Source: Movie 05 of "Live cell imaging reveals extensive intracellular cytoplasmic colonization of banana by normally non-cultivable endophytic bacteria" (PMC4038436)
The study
The authors examine fresh, unfixed shoot tissue and cell cultures of banana by live light microscopy, with and without stains, to ask what the small particles seen inside the cells are and whether they include bacteria.

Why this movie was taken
It is part of the tests of stains on fresh tissue. A thin section (about 50–100 µm) of banana cv. Grand Naine was stained with dilute safranin (0.005 %), a red dye that stains pure bacterial cultures red; it is not specific to bacteria and can colour plant tissue too. Single bright-field view, 100× objective (×1000), colour camera, no fluorescence. The caption lists it as an x–y–t scan (one plane over time); whether the focus was changed during filming is not stated. The printed clock runs from 00:00:00 to 00:00:29, read as about 29 s. No scale bar is seen in the frames supplied.

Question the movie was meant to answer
After dilute safranin staining, what small particles can be seen in the tissue, where are they, what colour are they, and do they change position or not over time?

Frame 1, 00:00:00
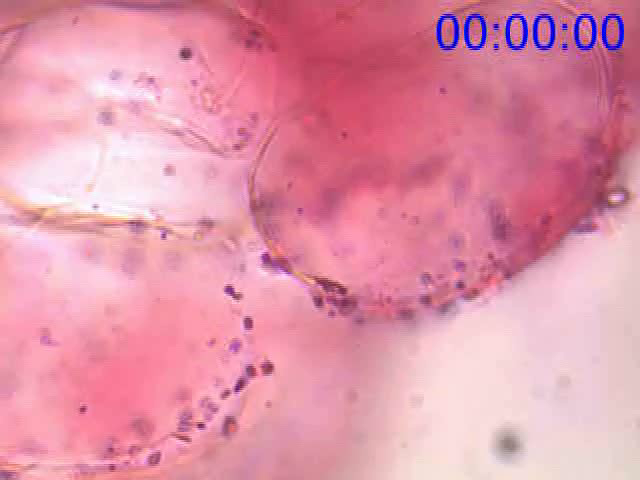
These are large, rounded cells of banana shoot tissue, probably parenchyma. In a living, mature cell of this type, a big vacuole presses a thin layer of cytoplasm against the wall, and that layer carries the nucleus, plastids, mitochondria and oil bodies, often moved by actin-driven streaming. Shoot-tip sections of this cultivar were described elsewhere as lacking large vacuoles, with bacteria reported in the narrow space between wall and membrane (PMC4455319). Safranin is a cationic dye that binds acidic material such as nucleic acids, wall polymers and phenolics, so it could mark bacteria, organelles or phenolic deposits alike. The movie asks which particles take it up, where they sit, and whether they move.

At the start, the dye has entered the section unevenly, tinting some cells strongly and leaving another nearly clear. Many small bodies have stained darker and more purple than the diffuse red around them. They are mostly round or oval, with some pairs and short rows, and a few have paler centres. They gather along cell margins: in the lower cell a chain follows the edge, seemingly just inside a faint wall, which fits peripheral cytoplasm or the space between membrane and wall. Others lie over cell interiors, but in a thick section their depth is uncertain. Form and staining alone cannot separate bacteria from organelles, and one frame cannot show movement or whether these cut, stained cells are alive.

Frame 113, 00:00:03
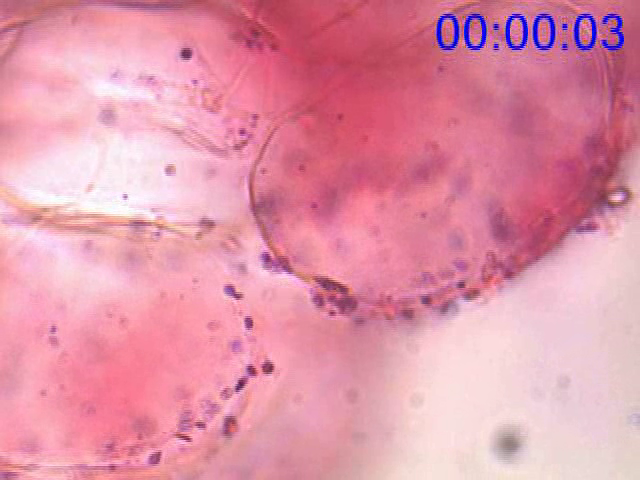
Small stained bodies are free to move inside all three cells, while the lower cell's marginal bodies are held in place. Over three seconds the chain along its edge keeps its order and spacing. A dark body deeper in the same cell shifts a short way, then pales to a faint spot while the chain is still sharp, so it probably left the focal plane. Nearby, a loose pair changes position and spacing and becomes crisper.

The strongly stained cell also holds fluid: near its centre one dark dot steps by two to three of its own widths and turns back, while fainter neighbours wander separately. In the clear upper cell, a tiny body works its way along the lower wall toward the strongly stained cell, covering about five of its own widths with pauses and small reversals.

The short, uncoordinated displacements fit Brownian motion in fluid, perhaps vacuolar sap; the clear cell's body suggests slight fluid drift as well. Weak swimming is not excluded, but nothing moves together as in streaming. The lower cell's marginal bodies are probably trapped in cytoplasm or stuck to wall or membrane. A slight late focus shift may explain some edge changes. Mobility alone identifies neither bacteria nor organelles, and does not show the cells are alive.

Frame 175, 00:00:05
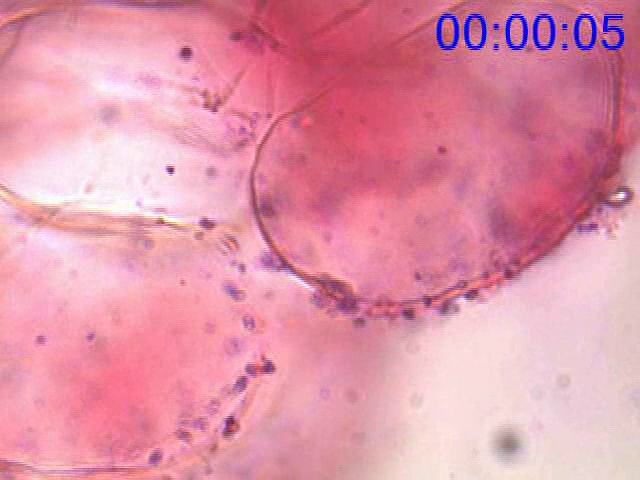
The lower cell's interior behaves as a fluid in which stained bodies move independently. The loose pair noted earlier turns from stacked to side by side, then separates to several body-widths within about two seconds, one partner drifting toward the cell centre and the other away. They were therefore probably two unattached bodies lying close together, and this gives no evidence of division. The gradual, uneven separation fits Brownian motion, perhaps with slight fluid drift. Weak swimming remains possible, but neither makes a sustained run.

The marginal chain keeps its order and spacing, so those bodies still seem anchored. In the clear upper cell, two dark bodies also stay put, while the much smaller one loops away from the lower wall and back, still gaining two to three of its own widths toward the strongly stained cell before it fades. Its net progress since the start fits slow drift of the fluid added to Brownian motion, though one body cannot exclude weak swimming. A small dot in the strongly stained cell keeps wandering by about two of its widths, and fades.

Late in the interval the chain softens while the neighbouring cell's wall sharpens, indicating a focus change; chain bodies now look paler-centred, so pale centres cannot be taken as internal structure.

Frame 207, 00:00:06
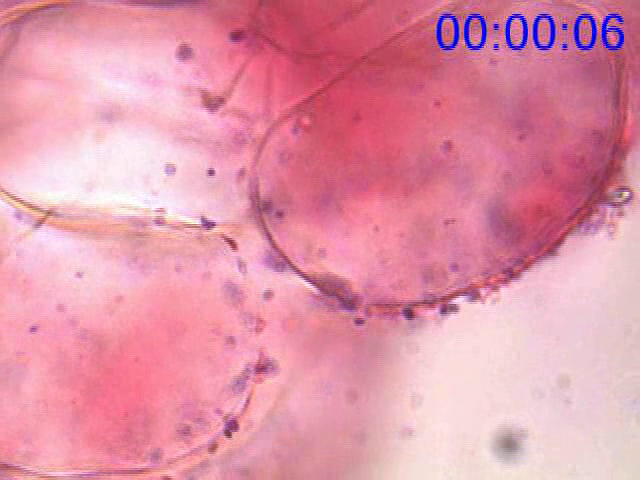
Stained bodies occupy several depths in these cells, and this interval mostly reveals that arrangement as focus passes through the section. In the clear upper cell, one dark body pales while its neighbour sharpens, both without leaving their positions, so they are probably held at different levels. Beside the wall of the large, strongly stained cell, a smudge resolves into two adjacent bodies. This is not division. Deeper in that cell, one dark body pales to a ring with about one width of displacement, while another moves by about two widths toward the lower wall, sharpening and then fading on the way. These bodies are loose and show Brownian-like steps at changing depth, not production, loss or a swimming run.

Dark bodies along the outer side of this cell's lower wall keep their places. They may adhere to its outer surface, perhaps after release from cut cells, although overlap with material at another depth is possible.

In the lower cell, one of the separated bodies shifts slightly again while the other fades, still consistent with Brownian motion. The marginal chain blurs as the nearby wall becomes clearer, giving no sign that its bodies have detached.

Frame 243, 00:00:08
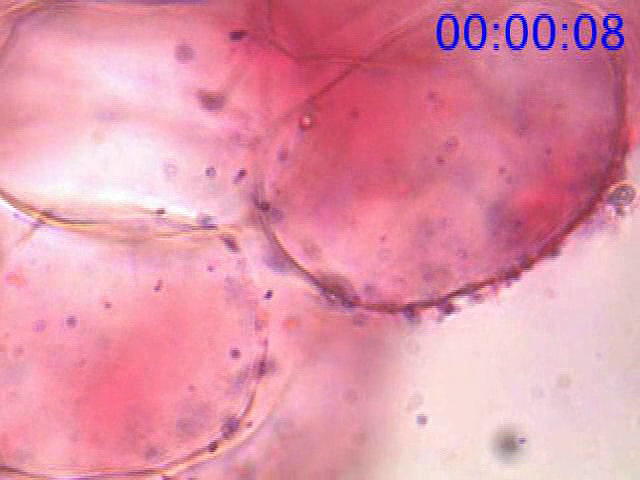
The lower cell's fluid interior holds loose stained bodies at several depths, and the moving focal plane is now bringing a new set into view. One near its inner margin darkens and sharpens with only a small shift, and a smudge deeper inside resolves into a round body; neither has newly formed.

Tiny bodies in the upper part of this cell wander by short steps, at least one apparently reversing direction, which favours Brownian motion over swimming or streaming. A second dot appears beside one of them and the two then look joined. The second arrives separately, so this is approach or overlap in depth, not division.

In the clear upper cell, a dark body becomes ring-like in place while another beside the strongly stained cell sharpens. Bodies along that cell's outer wall stay in position, consistent with attachment.

Small dark bodies also come into focus in the fluid outside the tissue. Some particles are therefore extracellular, perhaps released from cut cells or introduced with the mount, so particles overlying cells are not necessarily inside them.

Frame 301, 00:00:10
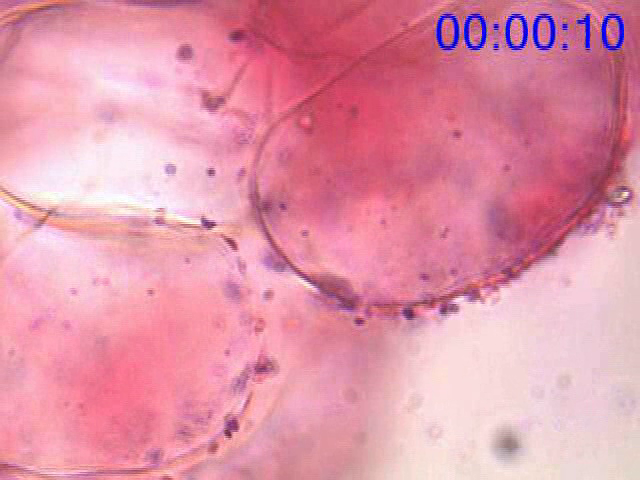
The strongly stained cell now shows bodies on both sides of its wall, as focus reaches the end of its travel just after 8 s and turns back. Inside, a smudge near the left wall tightens into a dark dot almost in place, so it was already there and is held or moving little. Deeper in the cell, several small bodies are loose: one wanders by about two to three of its widths in a little over a second, others shift by one or two in different directions, and a close pair changes orientation. These uncoordinated paths fit Brownian motion in a fluid interior, probably sap. A domed, stained mass lies against the inner face of the lower wall; it is probably the nucleus or a clump of peripheral cytoplasm.

Outside that wall, the row of bodies keeps its order while sharpening, and one sits just clear of the wall line. This strengthens external attachment over chance overlap, though not every body's depth is settled.

In the clear upper cell, two ring-like bodies become solid and dark without moving, again showing that pale centres depend on focus. Loose bodies in the lower cell mostly fade, while one in the outside fluid shifts slightly as it pales, consistent with passive drift or Brownian motion. None makes a sustained run, and their identity remains open.

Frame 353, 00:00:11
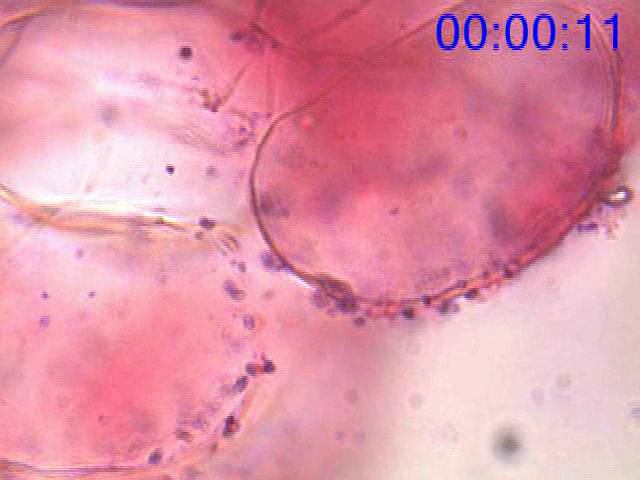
The marginal bodies of the lower cell are held firmly. As focus returns toward their level, the chain sharpens again where its blurred members lay, in the same order, so they stayed put while unclear. One dark clump in it resolves into two adjoining bodies; because this comes with the focus change, it is not evidence of division. Tiny bodies in the upper part of that cell still take short, uncoordinated steps, as Brownian motion would produce.

In the clear upper cell, two neighbouring bodies exchange sharpness without moving, which again places them at different depths. In the strongly stained cell, the body near the left wall fades in place, while a dot deeper inside wanders by two to three of its own widths in under two seconds and a tumbling pair pales beside it. That cell's interior is therefore fluid here, probably sap inside a held outer layer.

The domed mass on that cell's lower wall now looks grainy, with dark bodies within or over it. This favours clumped cytoplasm and particles over a smooth nucleus, without excluding one. The row outside the wall keeps its order, consistent with attachment.

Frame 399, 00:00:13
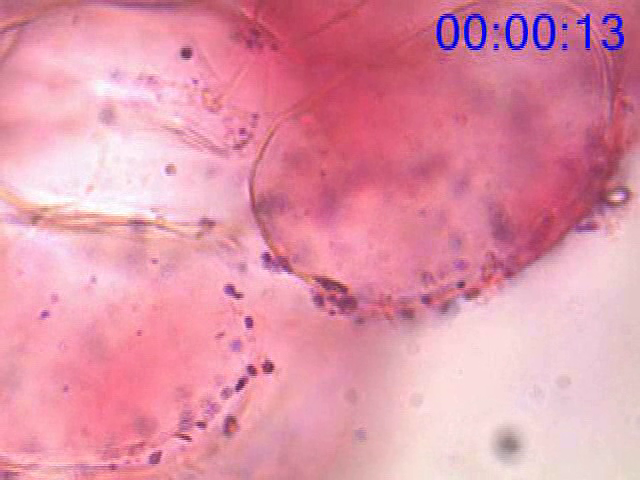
The lower cell carries a nearly continuous layer of stained bodies along its margin, and more of that layer is now reaching focus. Blurred gaps in the chain resolve into separate bodies where smudges already lay, and a paler one just inside the chain sharpens in place, so these are held at slightly different depths. One ring-like member becomes solid and an oval one becomes a large-and-small pair, neither showing growth or division. This fits bodies embedded in peripheral cytoplasm, or stuck to membrane or wall.

In the same cell's interior, tiny bodies wander separately. Two come close together, then only one remains clear; another meanders toward a pale neighbour that darkens nearly in place. These uneven paths again favour Brownian motion in fluid.

In the clear upper cell, clusters of very small bodies appear along fold-like lines near its end and hold position, probably attached. Beside the strongly stained cell's domed mass, grains resolve into distinct bodies, some seemingly beyond the wall line, so part of that mass may be external.

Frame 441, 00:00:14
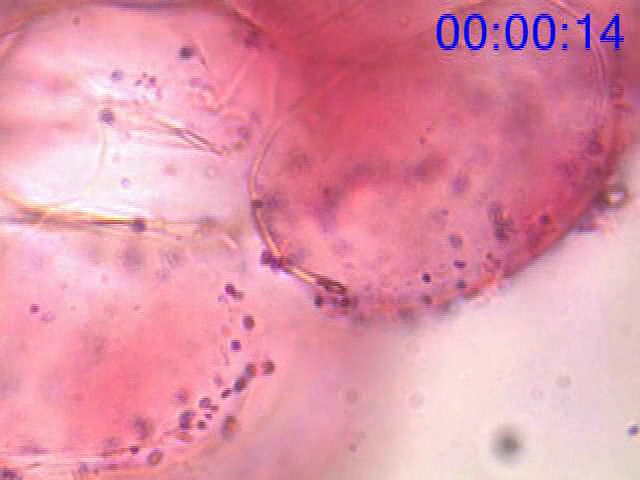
Both rounded cells appear to carry bodies across a curved surface, not just along one outline. In the lower cell, outer chain members soften while smudges just inside resolve into small bodies and a pale one darkens, all in place. In the strongly stained cell, the row along the outer wall blurs while several bodies farther in sharpen almost in place. This fits focus moving along the sloping margins, with bodies held at different depths in peripheral cytoplasm or stuck to membrane or wall. Those in the strongly stained cell may therefore lie over or under the vacuole, or even on the outer surface.

Among these held bodies, a much smaller one in the strongly stained cell drifts by about three of its own widths past a larger, fixed smudge, darkening on the way. It shows loose and held bodies together in this cell, probably at different depths.

The lower cell's loose bodies keep wandering separately: one tiny body drifts toward the cell base, turns and steps back within about a second, while a larger one shifts one way and then the other. These reversals again favour Brownian motion over swimming or streaming.

Outside the tissue, one body drifts slightly and fades as another enters view, so unattached particles remain in the surrounding fluid.

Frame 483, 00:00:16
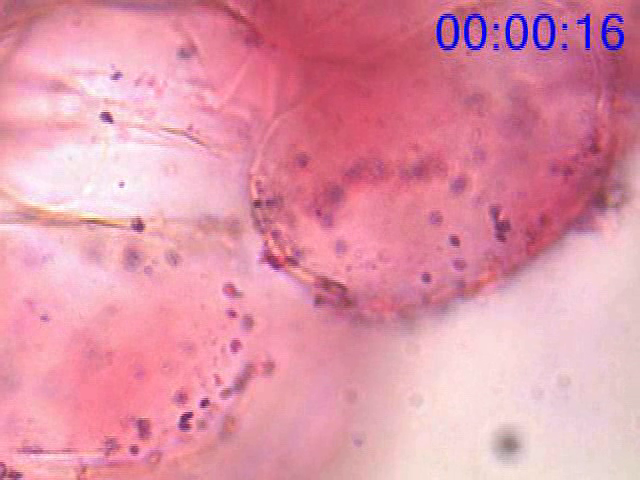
The lower cell's margin holds loose bodies as well as fixed ones. A small body that starts pale beside the uppermost pair of the chain moves in uneven steps by more than its own width into the gap below, darkening on the way, while its neighbours keep their places. This qualifies the earlier view that the marginal bodies are all held: some probably lie in fluid next to the anchored layer. A tiny ring-like body near the top of the cell hovers, then shifts sideways, again as Brownian motion would produce.

In the strongly stained cell, the outer row blurs while bodies farther in sharpen in place, and a dark arc resolves into a row of clustered bodies that stays put. They may sit in cytoplasm around the vacuole, perhaps in a strand across it, but nothing streams along the arc.

In the clear cell, one body resolves into a joined pair in place, a focus effect rather than division. Outside the tissue, one body drifts out of view.

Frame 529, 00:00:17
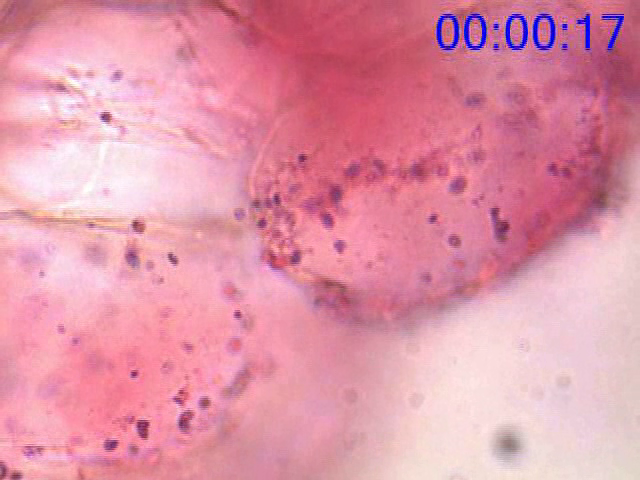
The strongly stained cell carries a dense patch of small grains near its left wall and a fixed arc of separate, round bodies deeper in. Both resolve almost in place as the lower wall blurs, so focus is probably reaching cytoplasm on the cell's curved face, or material stuck to its surface. The arc's order is unchanged and nothing streams along it. The grains may be organelles or vesicles, but bacteria cannot be excluded by form.

In the lower cell, two tiny bodies near the upper wall step back and forth beside a larger one that stays put, and a small marginal body jitters, confirming that it is loose. Another drifts inward unevenly by a few body-widths; Brownian motion with slight fluid drift would suffice, though weak swimming is not excluded.

A ring-like body near the upper wall becomes a short dark rod or pair in place, and an interior one darkens with little displacement: focus changes, not growth or division.

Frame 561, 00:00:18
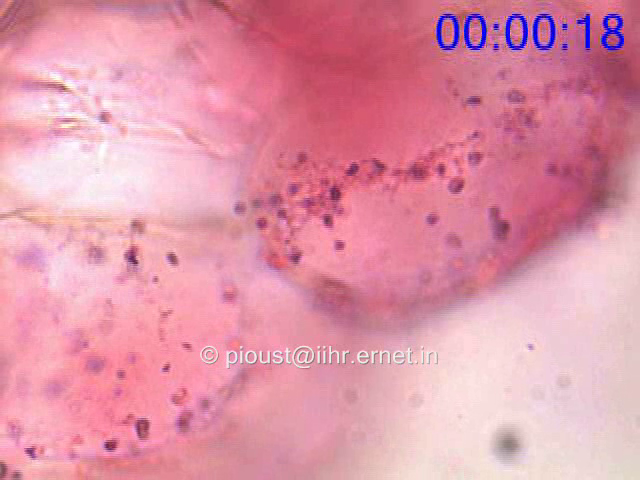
The strongly stained cell carries a continuous, grainy band linking the larger bodies of the arc. Fine grains resolve between them almost in place, and a smudge farther along becomes a cluster, so focus is exposing material already there. This strengthens the idea of a cytoplasmic strand or the edge of cytoplasm around the vacuole, holding larger bodies among organelle- or vesicle-sized grains, though bacteria among them are not excluded. In tobacco-relative leaf cells, active streaming carries organelles and vesicles at mean speeds of about 0.6-3 micrometres per second (PMC4591342). Here the order does not change, so streaming has probably stopped or is absent in this band.

In the lower cell, the loose marginal body slips along the edge until it touches and then overlaps the held ring-like body: approach, not division. An interior dot drifts unevenly by one or two body-widths and pales, still consistent with Brownian motion. Nearby, a short curved row of tiny grains sharpens in place, perhaps on a thin strand.

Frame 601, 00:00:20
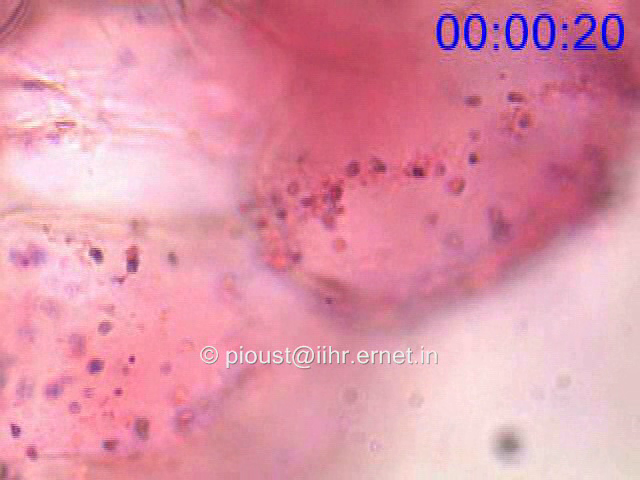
The lower cell carries another set of held bodies well away from its margin, now reached as focus continues through the section. Several smudges scattered across its interior become dark, compact bodies almost in place, while the short row of tiny grains and much of the right-hand chain fade. For over a second, these newly clear bodies barely shift, unlike the wandering ones seen earlier. They probably sit in cytoplasm on the cell's curved face, over or under the vacuole, so not everything in the apparent interior is loose in sap.

Near the upper wall, the two parts of a stacked body exchange darkness in place. One turns from dark to the dye's lighter tint, so such differences partly reflect focus and are poor evidence of different dye uptake or identity.

In the strongly stained cell, the fine grains of the band fade while several larger bodies stay sharp in the same order. The two size classes probably lie at somewhat different depths, and streaming is still not seen.

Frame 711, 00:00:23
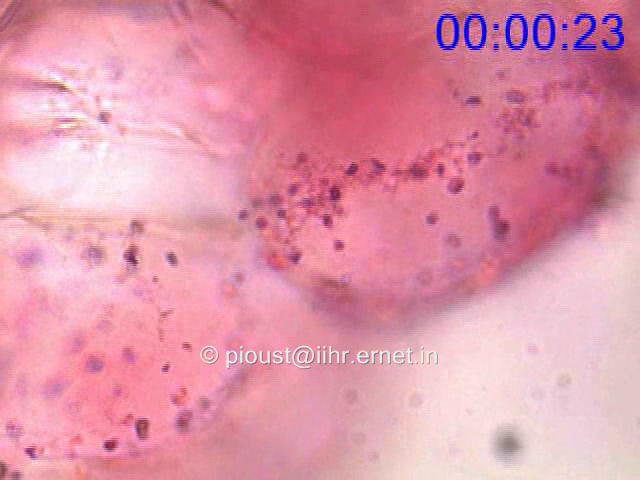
The cells' fixed bodies now get a return test: focus moves slightly further into the lower cell's interior set, then reverses at about 21 s, and structures seen earlier reappear in place. At first several interior bodies sharpen, barely moving; by 23 s they have paled while bodies at the lower end of the margin return in their earlier places, though most of the right-hand chain is still blurred. This strengthens the view that both sets are held at different depths, in cytoplasm or against membrane or wall. A short, slightly bent row of tiny grains also returns, consistent with a thin strand.

In the strongly stained cell, the fine grains fade and return as a denser, branching mesh around larger bodies of unchanged order. This fits stationary granular cytoplasm better than scattered loose particles, but does not identify the larger bodies. One of them turns from the dye's light red to dark in place, again a focus effect.

A pale body below the lower cell's stacked pair travels about four of its widths toward the chain side in two to three seconds, unevenly but mostly one way, while its fixed neighbours stay still. Loose bodies here typically move about one width in two seconds, so slight fluid drift is likely, and weak swimming cannot be dismissed from one path. No streaming is seen.

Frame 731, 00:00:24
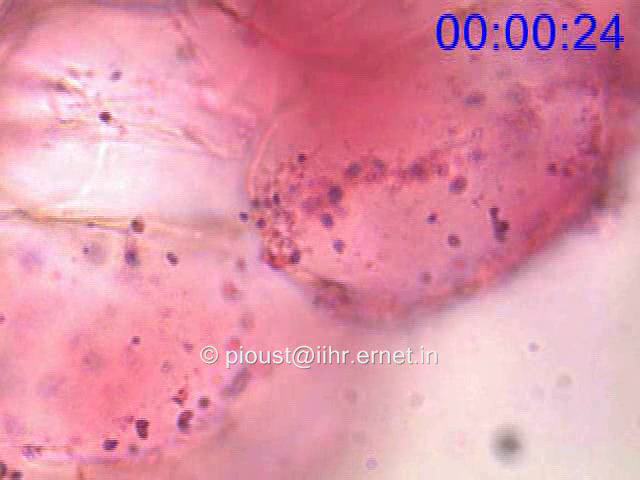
The strongly stained cell's left margin holds a fixed, granular layer that continues into the arc at a different depth. As focus carries on in the direction of its reversal, the left wall and a honeycomb-like mesh of grains beside it sharpen, while the arc's fine grains blur and its larger bodies soften in unchanged order. This fits stationary, perhaps vacuolated, cytoplasm lining the curved wall, with the larger bodies lodged in it. An elongated smudge near the lower wall resolves into stacked bodies in place, so it gives no sign of division.

In the lower cell, the interior set and the strand-like row of grains fade while more of the marginal chain sharpens, again with its positions kept. A small body emerges beside a fading interior one and darkens with only a slight shift; it was probably a separate neighbour at another depth, not a bud. Outside the tissue, a tiny body comes into view, jitters and pales, as unattached particles do in Brownian motion. No streaming or sustained swimming appears.

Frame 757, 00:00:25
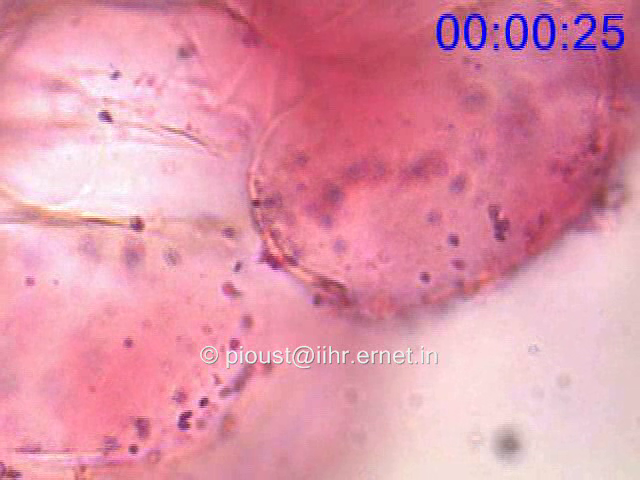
The junction between the three cells holds at least one loose body. A dark body that began beside the strongly stained cell's wall moves two to three body-widths toward the lower cell's upper wall in under a second, quickly at first and then more slowly. Near that upper wall, inside the lower cell's outline, a pale body moves about three widths away from the junction, darkening as it goes, and a smaller companion shifts the same general way. Fixed bodies nearby do not shift. The shared direction of separate bodies favours slight fluid drift added to Brownian motion over swimming, although short paths do not settle it. The junction body may lie outside the cells, but its depth is unsettled, and earlier sections of this cultivar's shoot tip showed no obvious intercellular spaces (PMC4455319).

Deeper in the lower cell, another body wanders by about one body-width and steps partly back, as Brownian motion would produce. Its marginal bodies sharpen in place, and an elongated smudge resolves into a short row.

In the strongly stained cell, the arc and mesh fade as the curved wall sharpens to a thick, layered edge, with bodies against it. This supports the wall and the granular cytoplasm occupying different depths. No streaming is seen.

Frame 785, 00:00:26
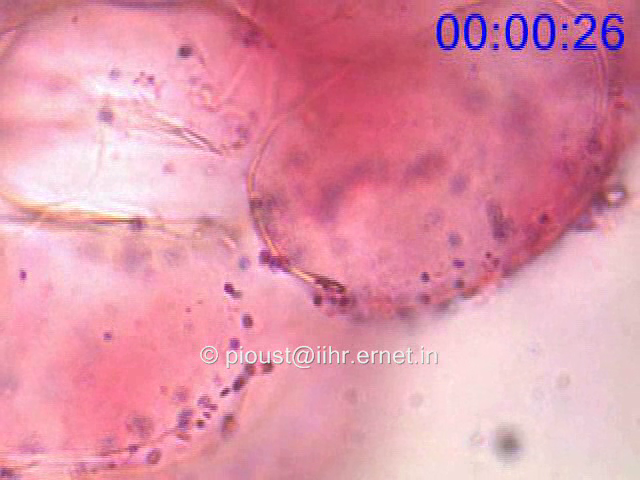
The lower cell's interior remains fluid enough for stained bodies to travel. One dark body moves away from the marginal chain by about two body-widths in a second, unevenly and with a small step back at the end. Another, farther in, shifts a shorter way in roughly the same direction. This suggests slight drift of the fluid added to Brownian motion, although two short paths do not exclude weak swimming or coincidence.

At the three-cell junction, the body that had just travelled now stays within about one width and blurs as it leaves focus. Its lack of further progress weakens the case for swimming. A second body just below it, nearer the top of the marginal chain, turns from dark to a pale ring while jittering by about its own width; the change from solid to ring is again a focus effect.

The held bodies keep their order. In the marginal chain, a dark clump softens as tiny bodies beside it sharpen, and a light-red member of a pair turns dark in place, again a focus effect. The strongly stained cell's arc fades while bodies along its lower wall sharpen in position, consistent with attachment to the wall or nearby cytoplasm. Neither set streams.

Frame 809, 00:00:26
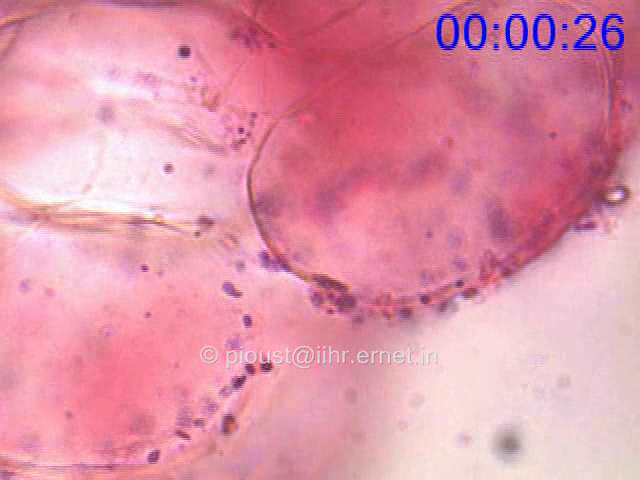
The clear upper cell keeps small stained bodies attached at several levels, and focus is now returning to one of them. Tiny bodies beside the fold-like lines near its end, seen earlier, resolve again in the same area; one rounder body darkens in place while another fades. Their return supports attachment to a wall or remnant cytoplasm.

In the lower cell's interior, a pale body near the upper wall darkens with only slight movement, and a fainter neighbour appears beside it late, so this is not evidence of division. A tiny body deeper inside takes a quick step of one or two body-widths, then mostly hovers, as Brownian motion would produce. The marginal chain keeps its order, although its upper pair changes from dark to lighter purple in place, again a focus effect.

The strongly stained cell's arc fades further as bodies along its lower wall sharpen into a fixed row, consistent with attachment there. No streaming or sustained swimming appears.

